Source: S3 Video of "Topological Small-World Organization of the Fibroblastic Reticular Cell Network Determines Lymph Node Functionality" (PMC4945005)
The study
The authors use Ccl19-idtr mice, in which diphtheria toxin kills FRCs, the stromal cells forming the lymph node scaffold. They give graded toxin doses and test what FRC loss does to the network and to immune cells in the node.

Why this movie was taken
It is the control recording, from a mouse injected with PBS instead of toxin. Dye-labelled P14 TCR transgenic CD8+ T cells were transferred intravenously, and 3 to 24 h later the surgically exposed right popliteal lymph node was imaged live by two-photon microscopy. Single panel, 3D reconstruction of a T cell zone, 300 x 300 x 64 µm. Cyan: transferred T cells. Grey: high endothelial venules (Meca79 antibody). Coloured lines: T cell tracks, colour-coded by time (bar at lower right). FRCs are not shown. 20 s intervals, about 30 min; clock at lower right. Scale bar 30 µm.

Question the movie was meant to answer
How do the transferred T cells behave over time in the T cell zone of a mouse not given toxin?

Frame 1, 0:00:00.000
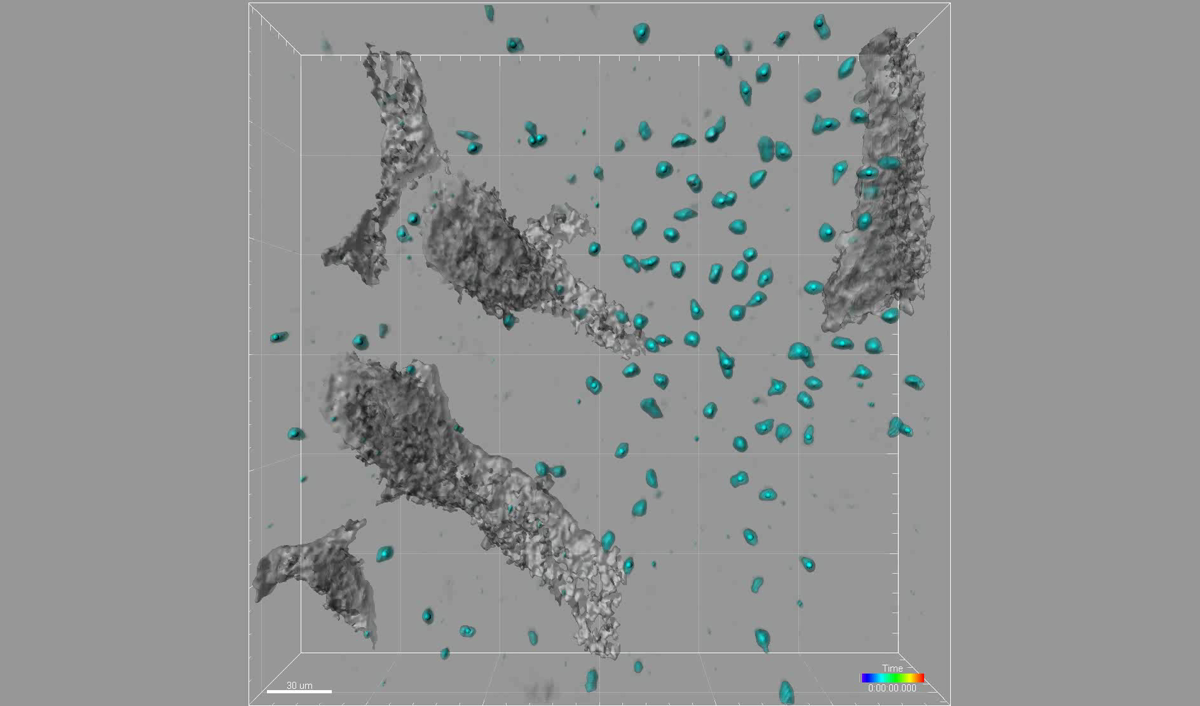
This lymph node T cell zone has already admitted the transferred P14 CD8+ T cells, which now lie mostly as separate cells in the tissue between the high endothelial venules. In lymph nodes generally, naive T cells leave the blood across these venules, using L-selectin, CCR7 and LFA-1. They then crawl through the T cell zone for hours, scanning dendritic cells before leaving through lymphatic sinuses. FRCs, unseen here, form the scaffold they crawl along and supply CCL19, CCL21 and the survival factor IL-7. The P14 receptor recognises an LCMV peptide. No infection or antigen is mentioned, so these cells are probably searching rather than being activated.

With PBS in place of toxin, the FRC network should be intact, giving the baseline motility against which FRC loss can be judged.

At time zero, the T cells are unevenly spread, dense in the parenchyma beside one venule and sparse around the others. A few overlie venule walls, but this projected view cannot show whether they are crossing. Many cells are elongated or pear-shaped rather than round, which suits amoeboid, polarised crawling. No tracks exist yet, so speed, direction and turning remain unknown.

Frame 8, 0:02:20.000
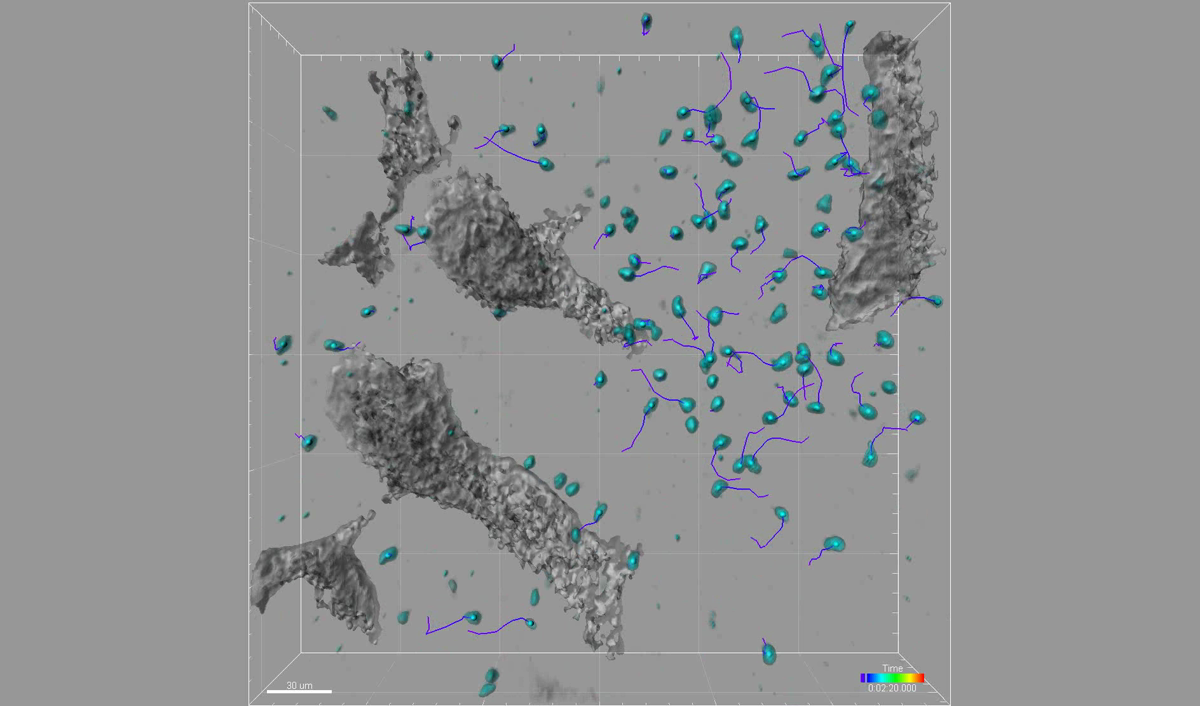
The T cells are crawling actively through the T cell zone, each on its own course. Within 140 s the longer tracks cover roughly 25 to 35 µm, or about 10 to 15 µm/min, the range reported for naive T cells in intact nodes. Others barely shift, including a pair beside the blunt end of the upper venule whose short tracks double back. The venules hold their positions, so tissue drift does not explain this movement.

Neighbouring cells head in different directions and many tracks bend sharply, so no shared pull toward one source is evident. This suits a local random search. Probably CCR7 responding to CCL19 and CCL21 sustains actin-driven motility, while the unseen FRC strands offer paths and branch points for turning; the tracks alone cannot show that contact.

Cells pass close to one another without building a lasting cluster, consistent with searching without antigen, although two minutes is too short to exclude longer stops. Many cells carry no track, so these paths sample the population.

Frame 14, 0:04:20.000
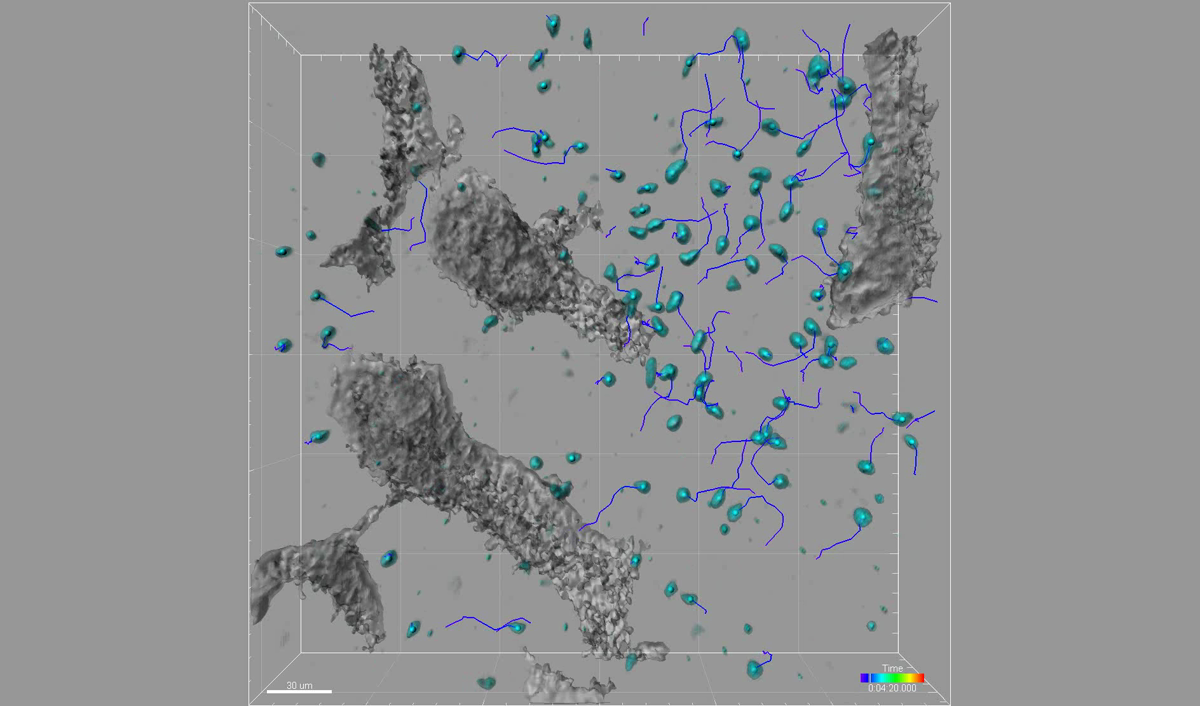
The T cells keep searching at about the same pace, and some apparent arrests prove to be brief pauses. The pair beside the blunt end of the upper venule, which earlier barely shifted, has separated: one cell moved along the gap between venules and the other crossed toward the small neighbouring vessel. One explanation is cycles of front-to-rear polarisation, stalling and repolarisation, perhaps at stromal branch points, without T cell receptor engagement.

Another cell crawls roughly 23 µm farther into the parenchyma, on a track that began over the lower venule's wall. It may have entered recently, but its crossing was not seen, and it could simply have passed the vessel.

Cells near the top of the right-hand venule draw into a tight cluster by 4:00, which by 4:20 has split into two compact subgroups rather than dispersing. Elsewhere, paths still diverge and the dense region persists, so individual movement has not redistributed the population. The oldest track segments are disappearing, so displayed length now underestimates total travel.

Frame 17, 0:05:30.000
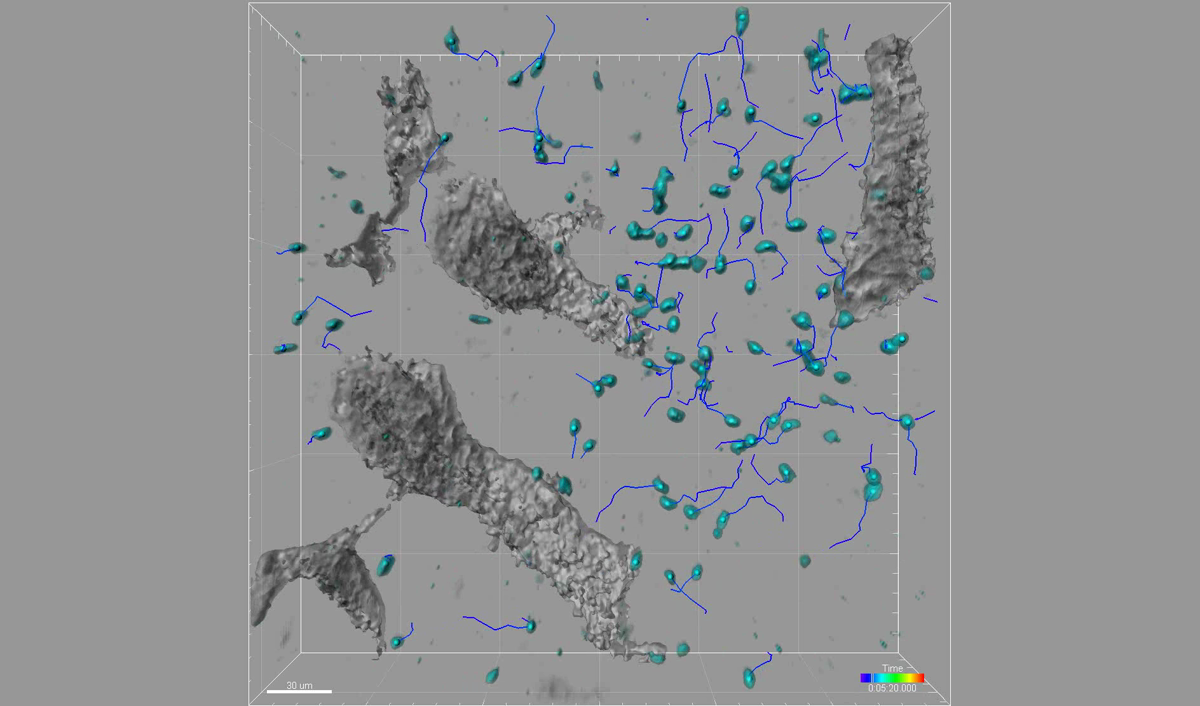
At clock 0:05:20, the T cells are still searching, and a single minute includes both fast runs and near-arrest. Left of the dense region, one cell crawls about 25 µm to join lingering cells. The cell in the gap between the upper venules continues roughly 20 µm on its course, so some runs persist for over a minute.

Between the two large venules, one cell approaches a slower neighbour until they nearly touch, while two others separate and head into the parenchyma. Two more stay close to the lower venule and barely shift. They may be held at the wall or paused beside it; the projection cannot decide.

The group near the top of the right-hand venule has still not dispersed: its two subgroups stay compact, one now reaching the venule's edge. Looping tracks there suggest local turning, perhaps around stromal branches or dendritic cells, both unseen. These stops remain too short to imply antigen-driven arrest.

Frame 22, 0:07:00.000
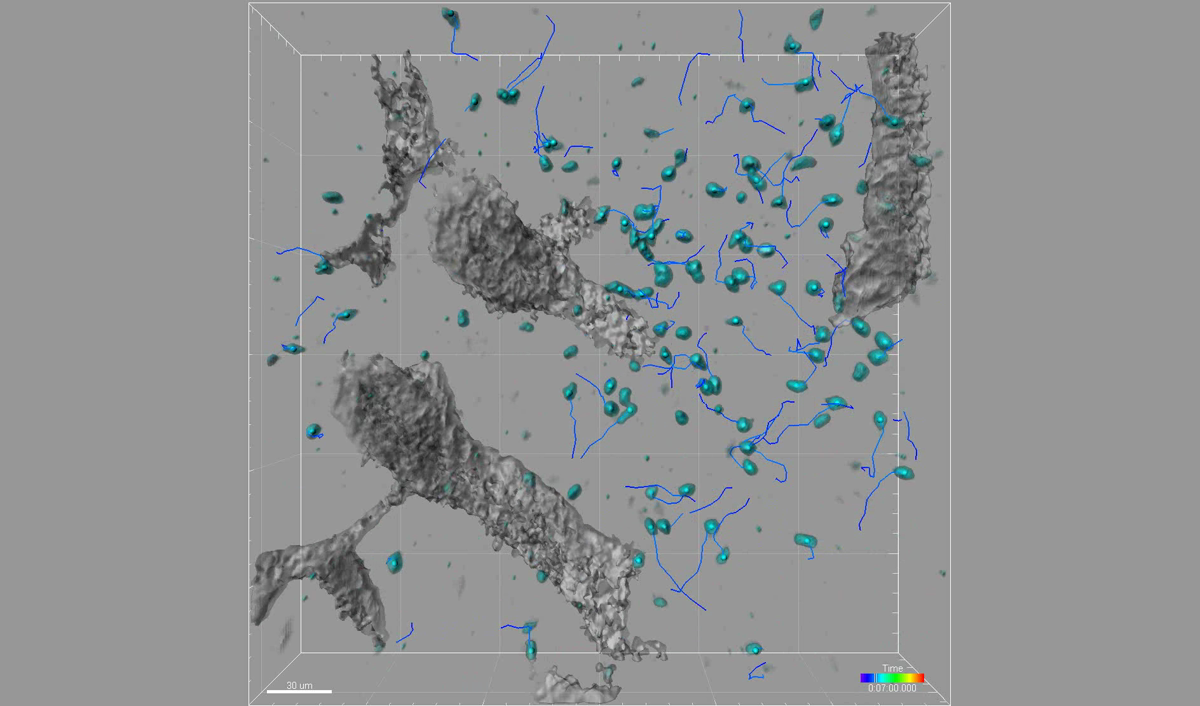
The T cells are still exploring, and the groups they form keep dissolving and re-forming elsewhere. The cluster near the top of the right-hand venule has now broken up: one cell crawled about 20 µm until it overlay the venule wall, while others moved into the parenchyma. Meanwhile, a new crowd gathered near the side branch of the upper venule. This turnover favours chance encounters or shared routes over stable antigen-driven clustering.

Two cells near the end of the lower venule ran about 25 µm on diverging paths in 100 s, roughly 14 µm/min. Between the large venules, one cell joined the previously close pair at a similar pace while its former companion went its own way. Crossing tracks with different exits suit a network of branch points, although the FRCs remain unseen.

A few cells hardly moved, including one beside the lower venule's end. Perivascular adhesion, or confinement by local structure, could hold it there; its projected position cannot distinguish these or establish entry or exit.

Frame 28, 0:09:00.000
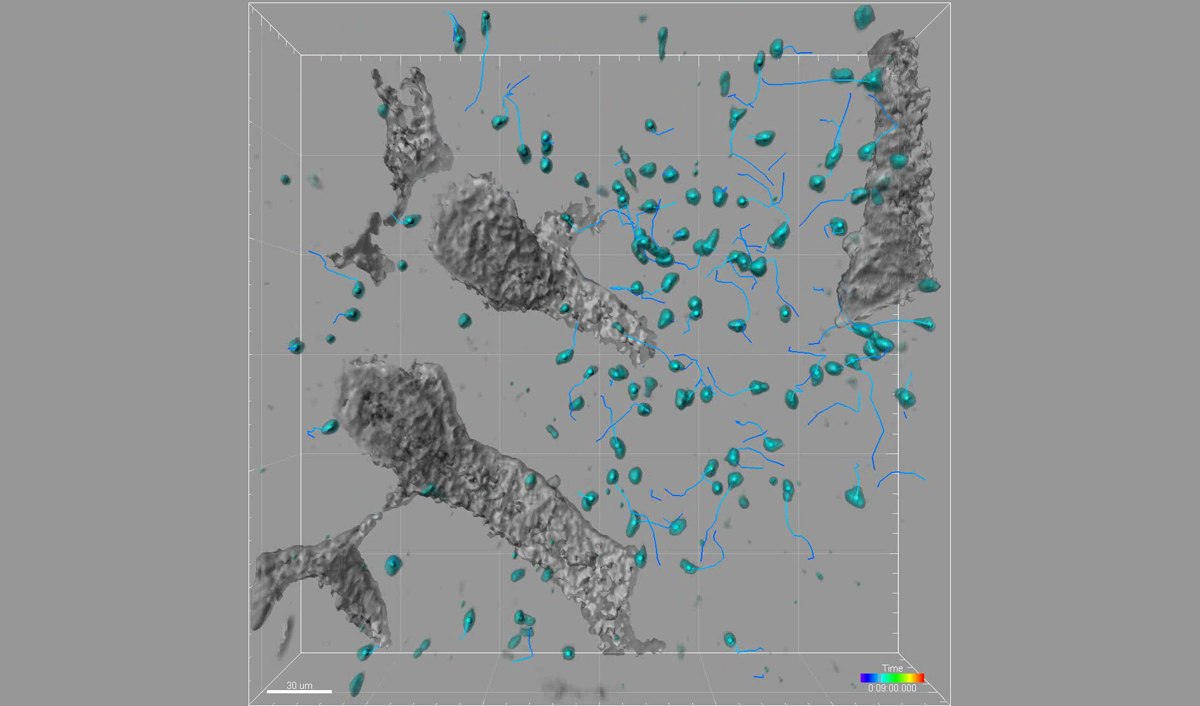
The T cells now show a wider spread of behaviour, from sustained runs to arrests lasting minutes. One cell crawls about 30 µm straight toward the upper part of the right-hand venule. Another leaves the tissue beside the upper venule's tip and runs about 25 µm onto that venule and along it, so cells approach vessels from the tissue side too. Both average roughly 13 to 16 µm/min. A third appears at the underside of the upper venule and moves roughly 20 µm into the gap. That could be recent entry or emergence from behind the vessel.

In contrast, the cell beside the lower venule's end and one in the gap just beneath the upper venule stay in place for the full two minutes, which suggests firmer adhesion, local confinement or poor viability.

The crowd near the upper venule's side branch loosens but keeps a compact core, so it turns over more slowly than the group that broke up beside the right-hand venule. Shared stromal paths or an unseen dendritic cell could hold it. New cells near the lower-left vessels may reflect a slight depth shift, since a venule fragment at the lower edge fades too.

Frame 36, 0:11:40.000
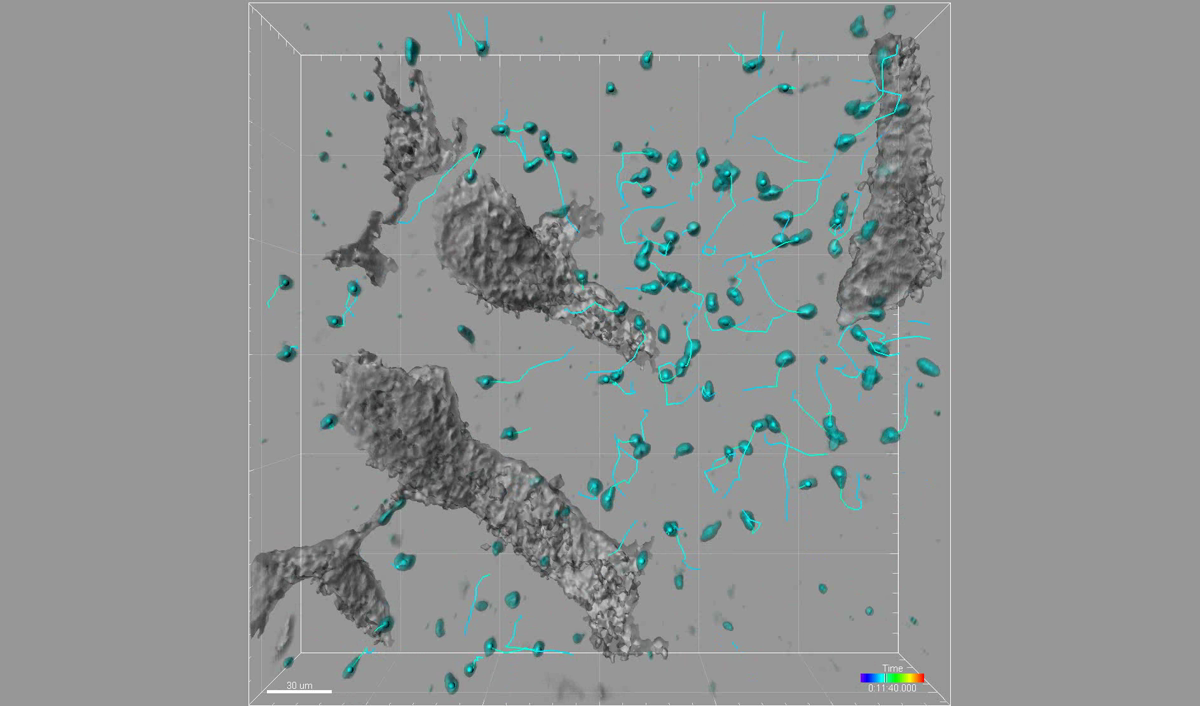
The T cells keep exchanging between loose groups while the dense region stays put. In the middle of that region, a tight knot of cells comes apart within two minutes, and one leaves on a roughly 30 µm run. The crowd by the upper venule's side branch persists but becomes looser, with cells leaving as others remain. A place where cells repeatedly slow down fits this better than a lasting antigen-driven cluster.

Vessel edges may also offer routes. One cell runs about 45 µm in 160 s from beside the small upper vessel to the gap next to the upper venule's blunt end. The cell that appeared beneath the upper venule continues about 35 µm along the gap between the large venules. Perivascular FRCs, unseen here, probably provide such paths, but projection can mimic following a wall.

The cell beside the lower venule's end still hardly moves, so it is probably held or poorly viable. The cell stalled between the large venules has also barely shifted, though its more tapered outline hints at returning polarity.

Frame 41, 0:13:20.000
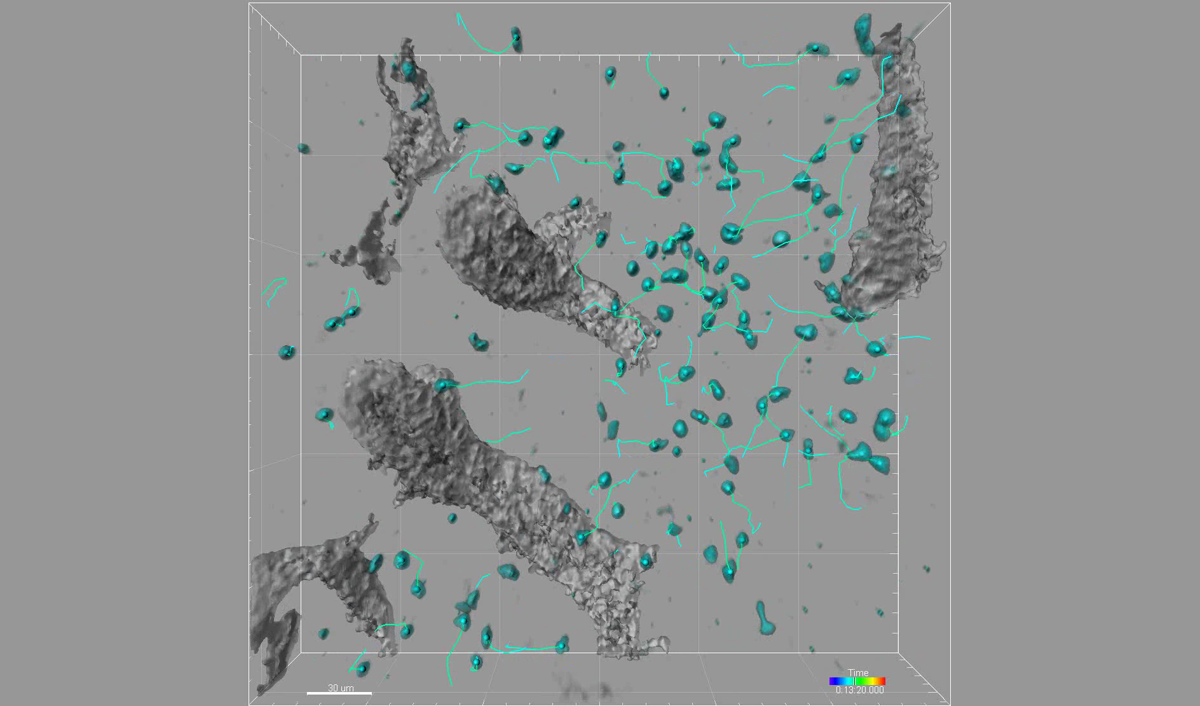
T cells already inside the node are now crawling from the tissue to venule walls, so a position beside a vessel need not mean recent entry. Three approach the lower venule's upper flank: the cell in the gap travels about 20 µm until it overlies the wall, one from the nearby pair covers a similar distance, and a third reaches the edge, then is lost from view. That third cell most likely passed behind the vessel; re-entry into the blood cannot be shown here. Perivascular stroma, unseen, could guide such paths, or random crawling could simply bring cells there.

Beneath that venule, what looked like one cell resolves within 20 s into two, and one runs off about 20 µm. This is too fast for division and suits overlapping cells parting.

The cell stalled between the venules becomes lobed but shifts only about 7 µm, so it is probing more than migrating. The one by the lower venule's end remains held, while the dense region persists.

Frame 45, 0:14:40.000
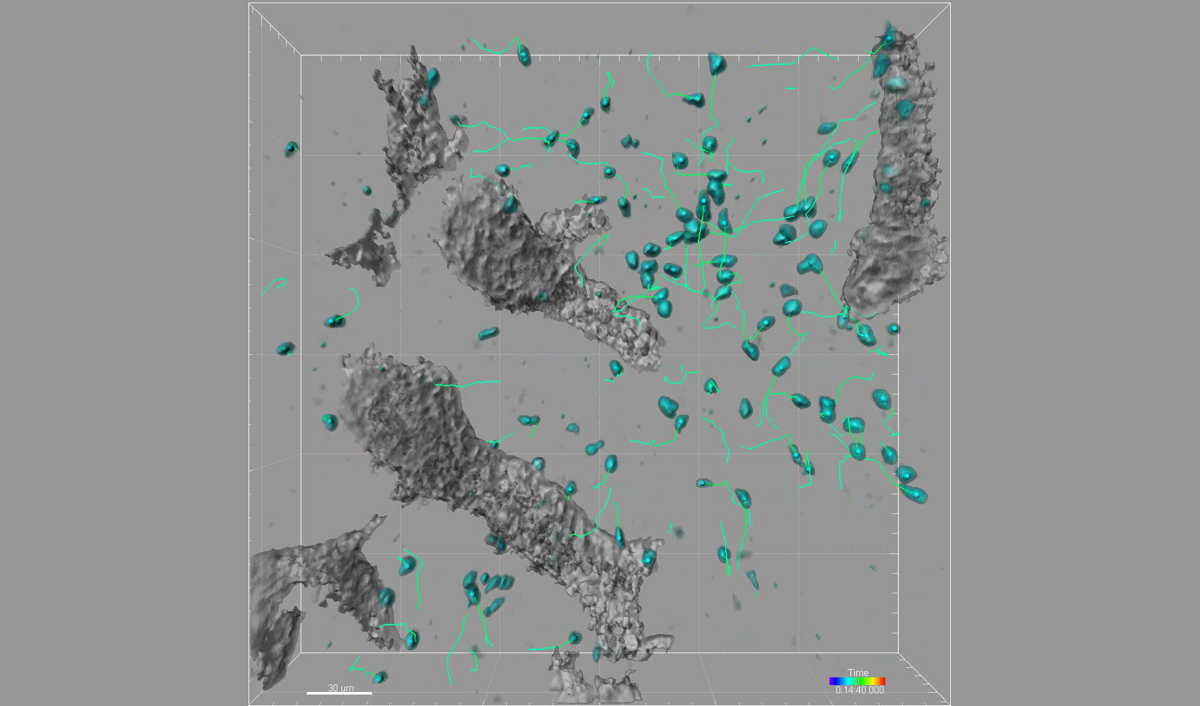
The T cells are funnelling briefly into shared routes, then parting. In the dense region, scattered cells draw into an arc-shaped chain by 14:00, which becomes a column pointing away from the upper venule by 14:40. Cells following the same unseen FRC strands could produce this, though projection can align cells at different depths. Some long straight track segments in this crowd appear too abruptly for crawling and may link different cells. Just above it, an isolated cell makes a clearer run of about 25 µm, near 20 µm/min. Beside the upper venule, three cells touch for under a minute, then separate, too briefly for antigen-driven arrest.

Cells also shift onto the right-hand venule's upper wall. The cell that had reached the lower venule's wall from the gap is lost from view; it could lie behind or within the wall, or beyond the imaged depth.

The stalled cell between the venules lengthens but moves only about 5 µm, so polarity alone has not restored migration. The one at the lower venule's end remains held.

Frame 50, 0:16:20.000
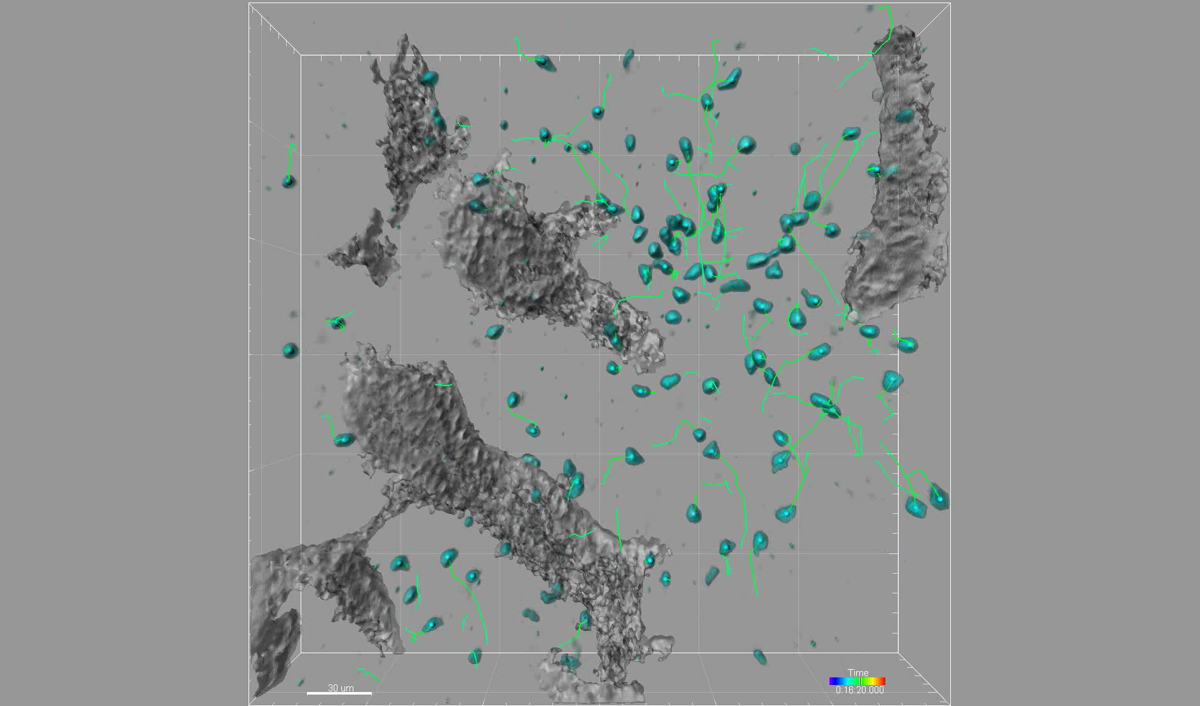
The T cells again exchange partners rather than settle, while the dense region as a whole holds its place. The column there breaks up by 15:20, and by 16:00 another file forms between it and the right-hand venule, with one cell stretched along it. Recurring short-lived files suit a branching set of shared paths, probably FRC strands, although cells at different depths could appear aligned. The small group beneath the lower venule disperses within about 40 s. A cell beyond the lower venule's end runs roughly 25 µm, near 15 µm/min, so baseline speed is unchanged.

Venule surfaces carry traffic as well. Two cells crawl the same way across the upper venule's blunt end, one roughly 17 µm, and another appears over its narrow tip; passage across the wall remains unproven. Fewer cells now overlie the right-hand venule's upper wall, but one there keeps its place.

A thin Meca79-positive bridge again joins the lower-left vessel to the lower venule, as it did earlier, so these are probably branches of one venular tree that depth or rendering hides at times.

The stalled cell in the gap briefly pinches and bends without travelling. The cell at the lower venule's end remains held as a second comes close by 16:00.

